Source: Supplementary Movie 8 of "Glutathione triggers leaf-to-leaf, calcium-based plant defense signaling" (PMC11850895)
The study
The authors wound one leaf of young Arabidopsis plants, or add small molecules such as glutathione (GSH) or glutamate to its cut edge, and examine calcium and defence-gene responses in other, untreated leaves, in normal and mutant plants.

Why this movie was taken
It is one of three close-up movies of leaf 6 (L6), made to compare stimuli given to leaf 1: GSH, glutamate and, here, mechanical wounding with scissors. Leaf 6 itself is not cut; leaves 1 and 6 are expected to share direct vascular connections. The plant is otherwise normal and expresses the calcium sensor GCaMP3 (green fluorescence, brighter when cytosolic calcium rises); the display runs from dark green through bright green to yellow and near-white, with no colour key given. Single panel, epifluorescence stereomicroscope, one image every 2 s according to the methods. The printed clock runs from 000 to 300 sec; in the study's imaging, 0 s is when leaf 1 is treated. No scale bar is visible in the first and last frames.

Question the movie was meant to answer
After leaf 1 is wounded, does calcium change in leaf 6, and if so when, where, and with what spatial pattern over time?

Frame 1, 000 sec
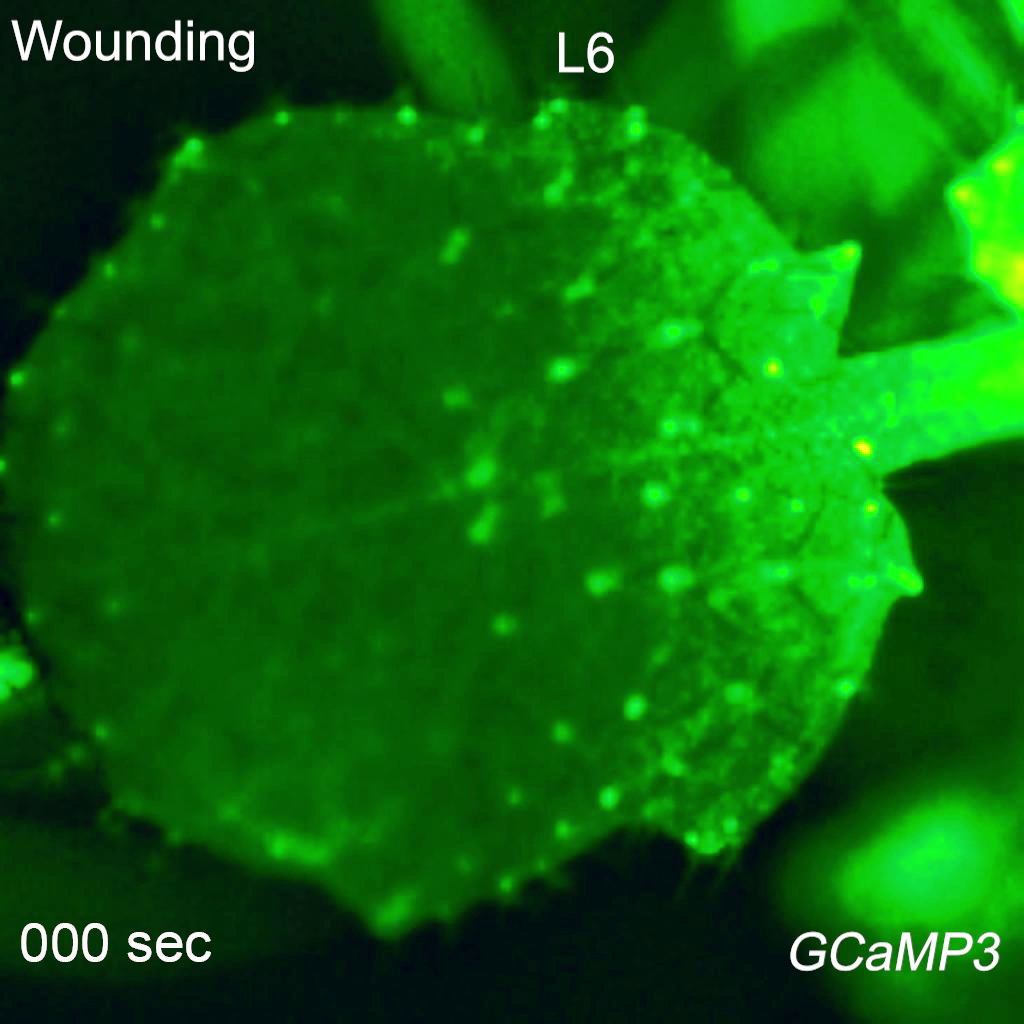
Leaf 6 is an uninjured, still-growing rosette leaf, joined through its petiole to the stem vasculature it is expected to share with leaf 1. Its midvein and branching lateral veins hold xylem and phloem, embedded in mesophyll and covered by epidermis. Cells normally keep cytosolic calcium near 100 nM by pumping it into the vacuole, ER and cell wall space, so opening channels gives a rapid rise that GCaMP3 reports. In other work, wounding releases glutamate and disturbs vascular pressure; glutamate receptor-like channels (GLR3.3 and GLR3.6) then help carry calcium and electrical signals to connected leaves, where jasmonate defences switch on. Glutathione fed into the xylem can also depolarize a distant leaf (PMC10828190). Cutting leaf 1 tests whether such a signal enters leaf 6, and by what route.

At time zero leaf 6 is mostly at rest: the distal blade is dim, the midvein is only a faint line, and no wave front is visible. The exception is a short bright streak, with faint tracks beside it, at the margin of one distal half, where calcium may already be locally raised. The basal blade, its marginal teeth and the petiole are also brighter. Arabidopsis leaves mature from tip to base, so these younger, smaller, cytoplasm-rich cells probably hold more sensor per area; a single frame cannot exclude higher resting calcium. The scattered bright points are probably trichomes or their bases, and those at the margin may include hydathodes. Any response must be judged as change from this uneven baseline.

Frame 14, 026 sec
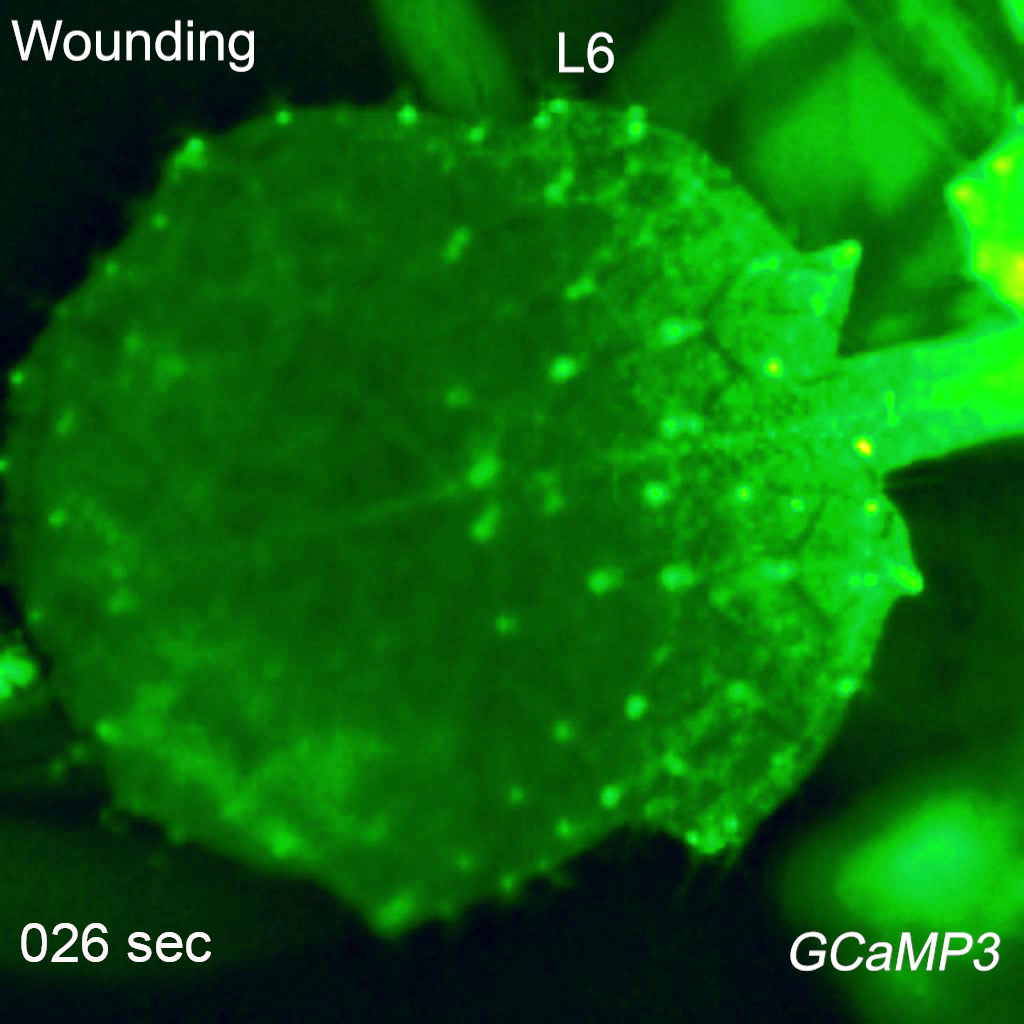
Calcium is now rising in the uncut leaf, beginning far from the petiole in one half of the distal blade. GCaMP3 brightens in faint, branching tracks around the marginal streak from about 4-8 s, is clear by 18 s, and by 26 s has widened into patches inland and along the margin toward the tip. Smaller, weaker patches also appear near the tip across the midvein.

The branching shape suggests cells along minor veins, with surrounding cells then recruited. No front is seen crossing the petiole, midvein or basal blade, and the rise grows out of a spot that was already bright at time zero. That fits local activity, perhaps spontaneous or caused by handling, better than a signal arriving from leaf 1, although a pressure change moving unseen through the xylem could have opened channels there. In the study's two other wounding movies leaf 6 shows no comparable spreading patches this early. In its glutamate movie, patches near the distal margin are already bright at 0 s and simply fade, so such activity also occurs without a wound signal entering the leaf.

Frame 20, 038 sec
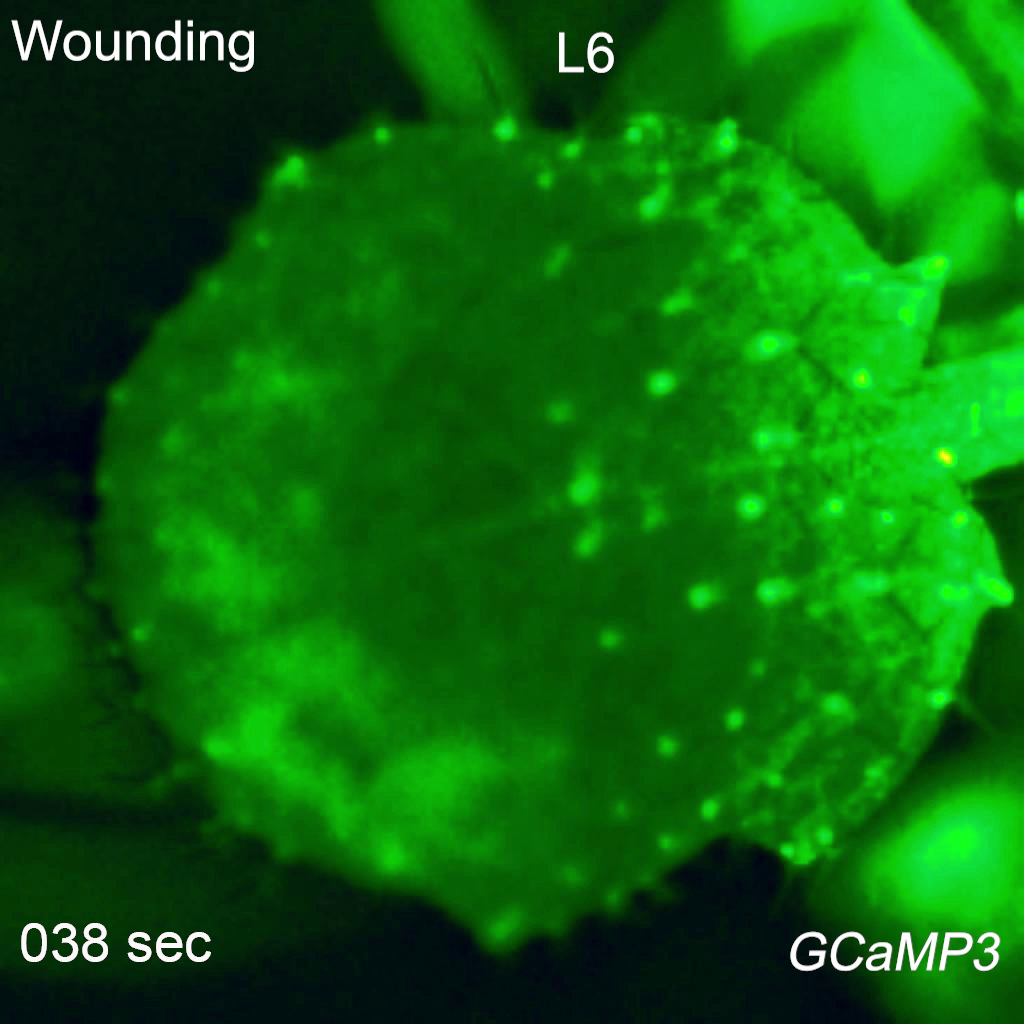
The distal calcium response is still under way when the plant is disturbed, and it then becomes stronger and wider. The patches look fainter at 28-32 s, but the whole field, including the petiole and neighbouring leaves, dims together and the patches keep their contrast, so calcium has not clearly recovered. The whole plant is jolted at 34-36 s. By 38 s the GCaMP3 patches are brighter than at any earlier moment, cover about twice the area they had at 26 s, and arc around the tip into the other half of the blade, while the midvein and central blade stay dim.

The jolt is probably the scissor cut itself, despite the clock's nominal zero. In the study's two other wounding movies leaf 6 is likewise jerked once, at 30-32 s and 40-42 s, whereas its glutamate and GSH movies show no such jolt. If so, the 4-32 s rise preceded the cut and was not a wound response. The stronger rise enlarges territories that were already active, so bending or touch-induced calcium entry is a likely trigger; a pressure change spreading quickly through the xylem is also possible. This movie cannot separate them, and blur hides the onset and any path through the petiole.

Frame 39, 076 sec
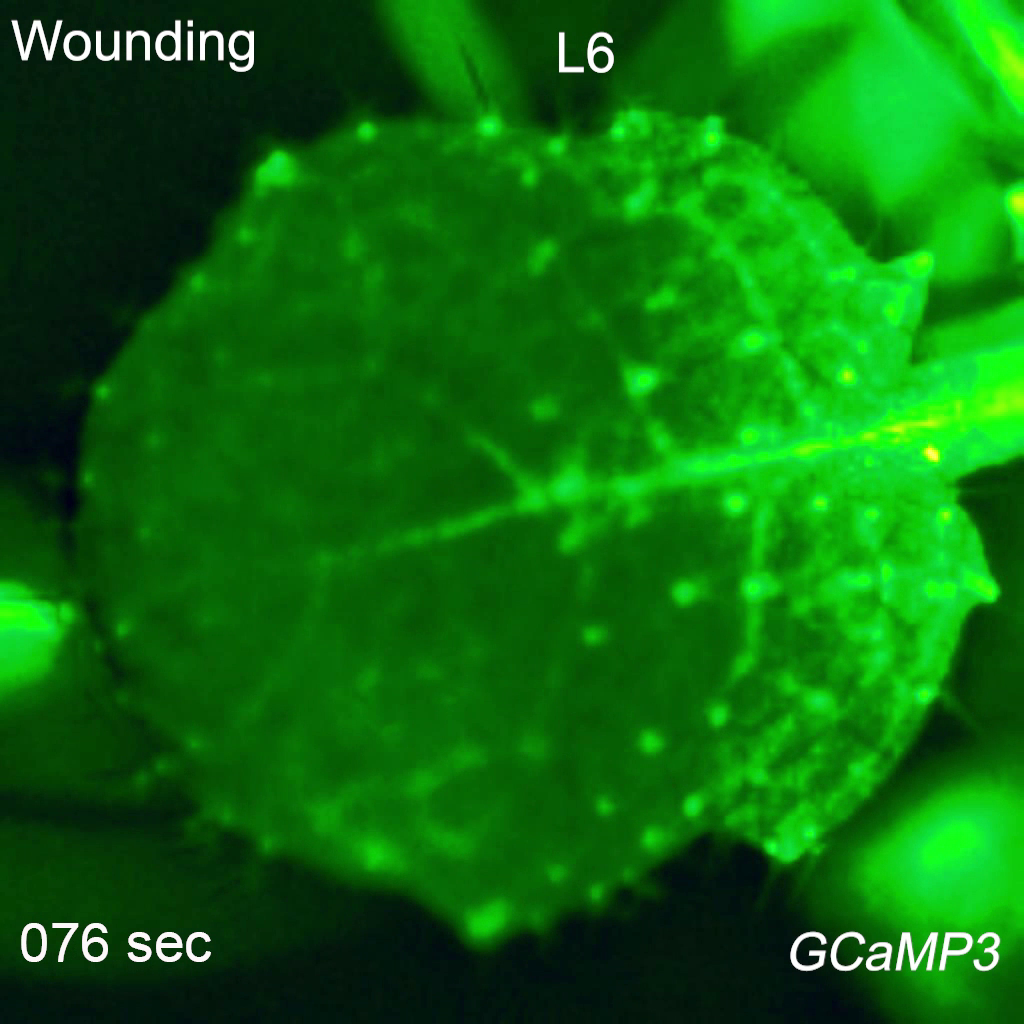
A second, clearly vascular calcium signal now enters leaf 6 through its petiole, after the distal one has faded. The distal patches peak at about 40-46 s and have largely gone by 64 s, as pumps clear calcium from the cytosol. At 64-66 s GCaMP3 steps up along the petiole and basal midvein; by 70 s the signal is past mid-blade, and by 76 s it is farther toward the tip and entering lateral veins on both sides. The mesophyll between veins stays mostly dim, so the response is still largely confined to cells in or beside veins.

This order fits the systemic wound signal: in other work, GLR3.3 acts in phloem and GLR3.6 in xylem-contact cells (PMC12411437). A neighbouring leaf beyond the tip also brightens gradually from about 56 s, so the signal is probably reaching several leaves. The distal patches, which came and went before the petiole lit, were therefore probably a separate event, from touch, bending or a fast pressure change. The vein signal follows the jolt by about 30 s. In the study's two other wounding movies the midvein lights roughly 30-40 s after the jolt, which strengthens the case that the jolt is the cut, although the cut itself is not seen.

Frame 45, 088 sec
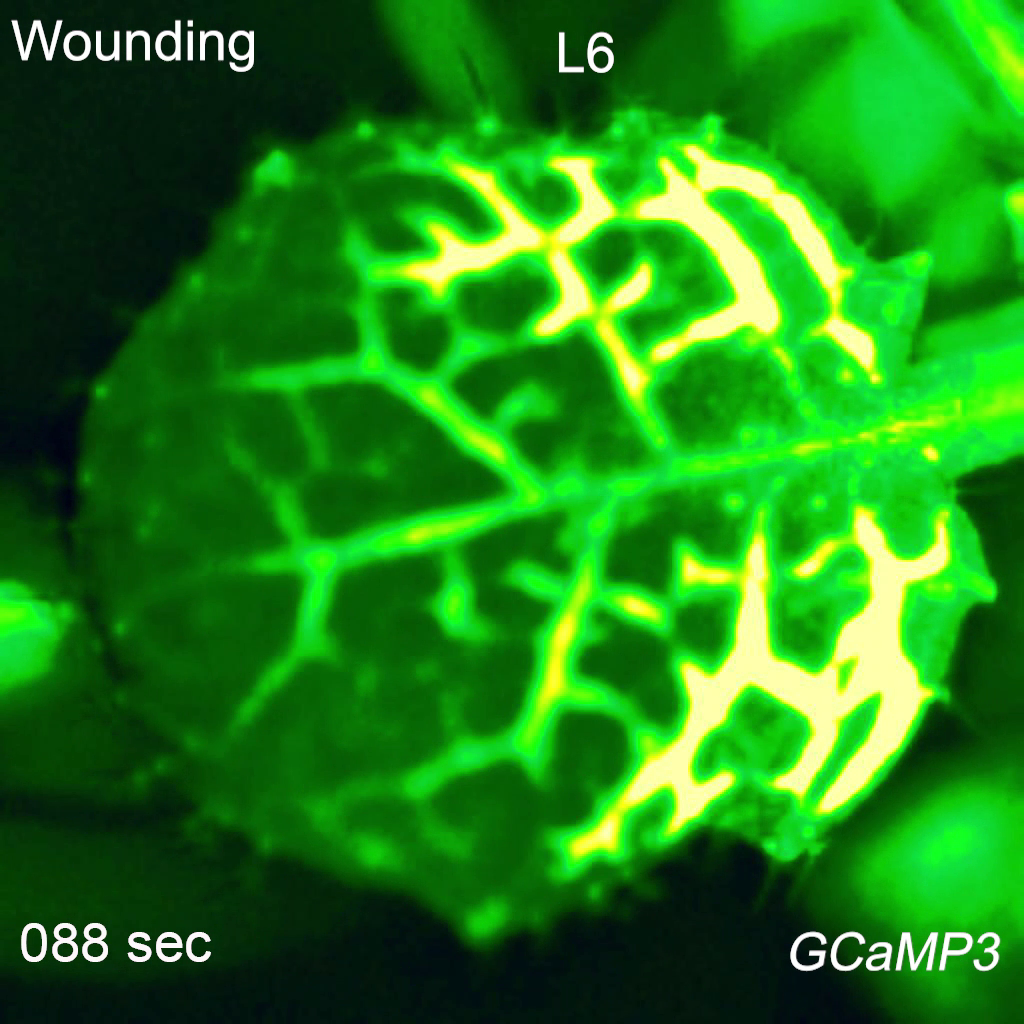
The wound-type calcium signal is now being amplified inside leaf 6, and at the base this strong response runs inward, from the outer vein loops toward the midvein, opposite to the faint signal that came before it. GCaMP3 flares at 78 s in an outer vein of one basal half and saturates by 80 s. A neighbouring lateral vein then fires from its outer fork, saturated by 84 s, to its inner stretch at 88 s, while its junction with the midvein stays weak. The opposite basal half follows in the same outer-to-inner order from 84-86 s. Toward the tip, by contrast, signal still spreads outward from the midvein, leaving distal veins weaker and the extreme tip dim. Dark mesophyll islands remain between veins; saturation exaggerates the width of the bands.

Passive dilution should weaken a signal as it branches, so cells in the outer loops probably regenerate it or collect a messenger delivered there, with GLR channels admitting calcium and perhaps store release adding more. Separate vascular strands feeding the basal margins could also explain the order, and the deep midvein may hide some signal. The two directions may mean more than one messenger: in the study's GSH movie the outer vein network also fires first while the midvein stays dark, whereas in its glutamate movie the midvein becomes strongly lit.

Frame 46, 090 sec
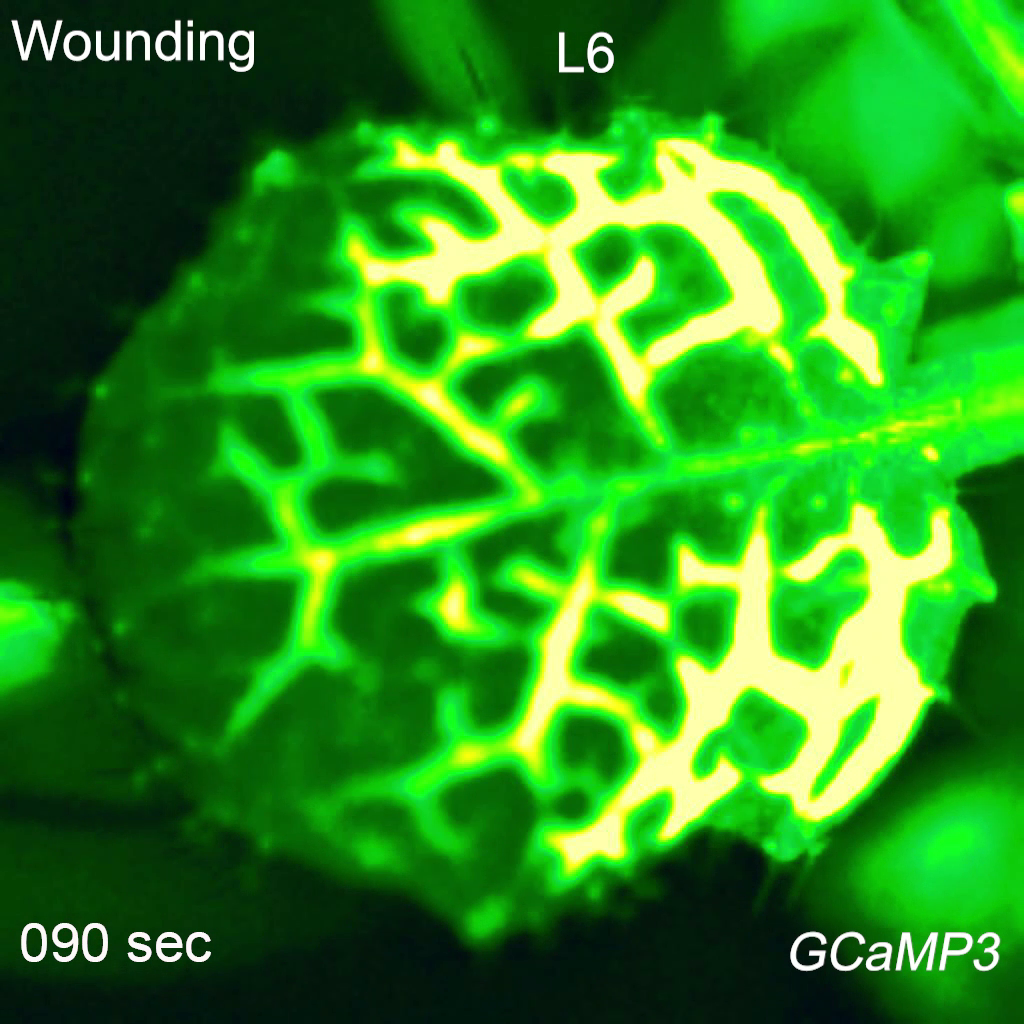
Calcium is now rising almost together along the distal vein network, so cells that the signal had already reached are amplifying their response. In only 2 s, GCaMP3 strengthens in the distal midvein, its lateral branches and several short veinlets, and a faint cross-vein toward the tip becomes distinct. The basal midvein and neighbouring leaves barely change, which argues against a general brightness shift.

Most of the gain lies on tracks already faintly lit. This suggests fast delivery through the vasculature, followed by slower local calcium entry, probably through GLR channels opened by glutamate or a pressure change. Simple cell-to-cell diffusion would be too slow to fill so much of the network at once. Basal bands widen slightly and a few enclosed mesophyll islands brighten, but most islands and the extreme tip remain dim.

The distal midvein now nearly saturates in places, so my earlier contrast between weak midvein and strong branches holds mainly at the base, where tissue depth may hide signal.

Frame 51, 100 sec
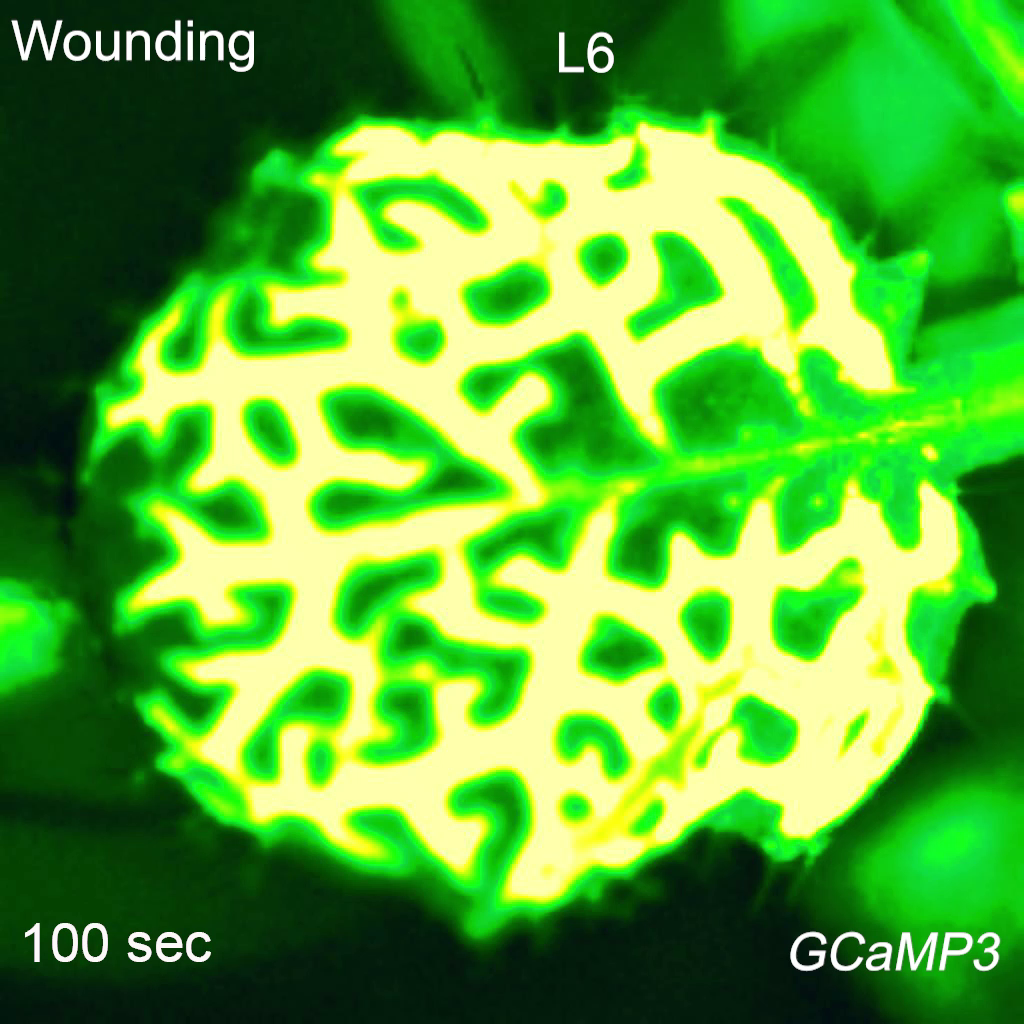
The calcium wave now recruits almost the whole minor-vein network of leaf 6. GCaMP3 keeps climbing steeply: lit distal veins saturate by about 96 s, then unlit veinlets and free vein endings switch on out to the distal margin by 98-100 s. At the base the strong signal completes its inward run, so the inner ends of the lateral veins, next to the midvein, fire among the last of their veins, at 94-98 s. This supports fast vascular delivery followed by local amplification, probably through GLR channels, and erases the base-to-tip difference I described earlier.

The bands also broaden and merge, shrinking the dark mesophyll islands. Calcium has probably spread into bundle-sheath and adjacent mesophyll cells as glutamate or another messenger diffuses through the wall space; in other work such spread out of veins was unchanged when plasmodesmata were narrowed (PMC9586480). Saturation and scattered light exaggerate the width. The island centres, basal midvein region and extreme tip still lag.

In one basal half, thin, less bright streaks appear from 96 s along veins that had saturated early. Vein cells there may be starting to pump calcium out while flanking cells stay high, but later frames must confirm a decline.

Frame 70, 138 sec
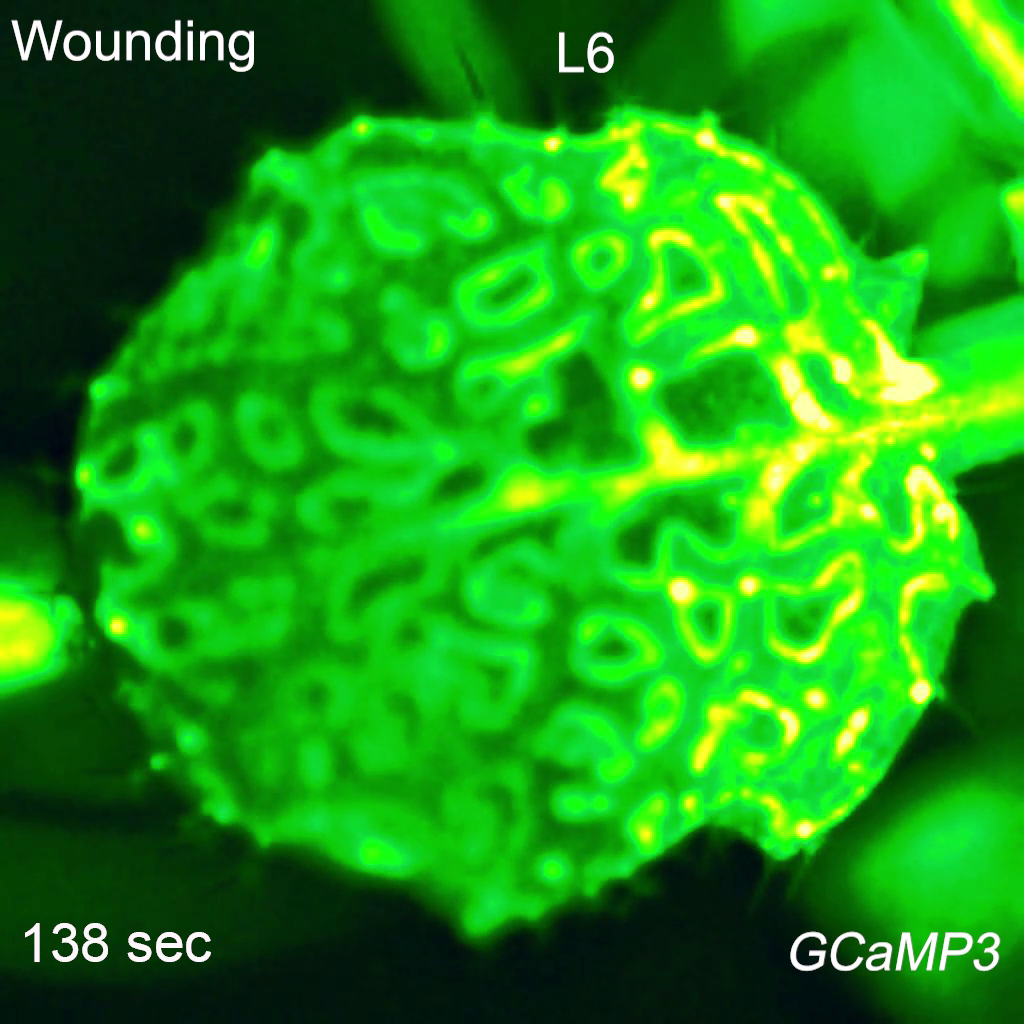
Leaf 6 is now clearing calcium from its vein network, and the cells reached first recover first. From 100 to 106 s the vein-centred bands still creep inward and toward the tip. GCaMP3 then falls along veins in the outer blade, drops steeply across the distal half between 112 and 120 s, and declines more slowly afterwards, though saturation hides when the fall really began.

By 138 s the pattern is inverted: dim vein tracks separate brighter rings around the mesophyll islands. This confirms the decline I suspected at 100 s and supports outward spread from vein cells into neighbouring mesophyll, which fired later. Channels such as GLRs have probably closed or desensitized, letting Ca2+-ATPases and Ca2+/H+ exchangers prevail.

Recovery does not simply follow arrival. The basal blade responded early yet stays high around its islands, and the late basal midvein has brightened, perhaps through continued vascular input or slower clearance in younger tissue. Small marginal foci, possibly hydathodes, also persist.

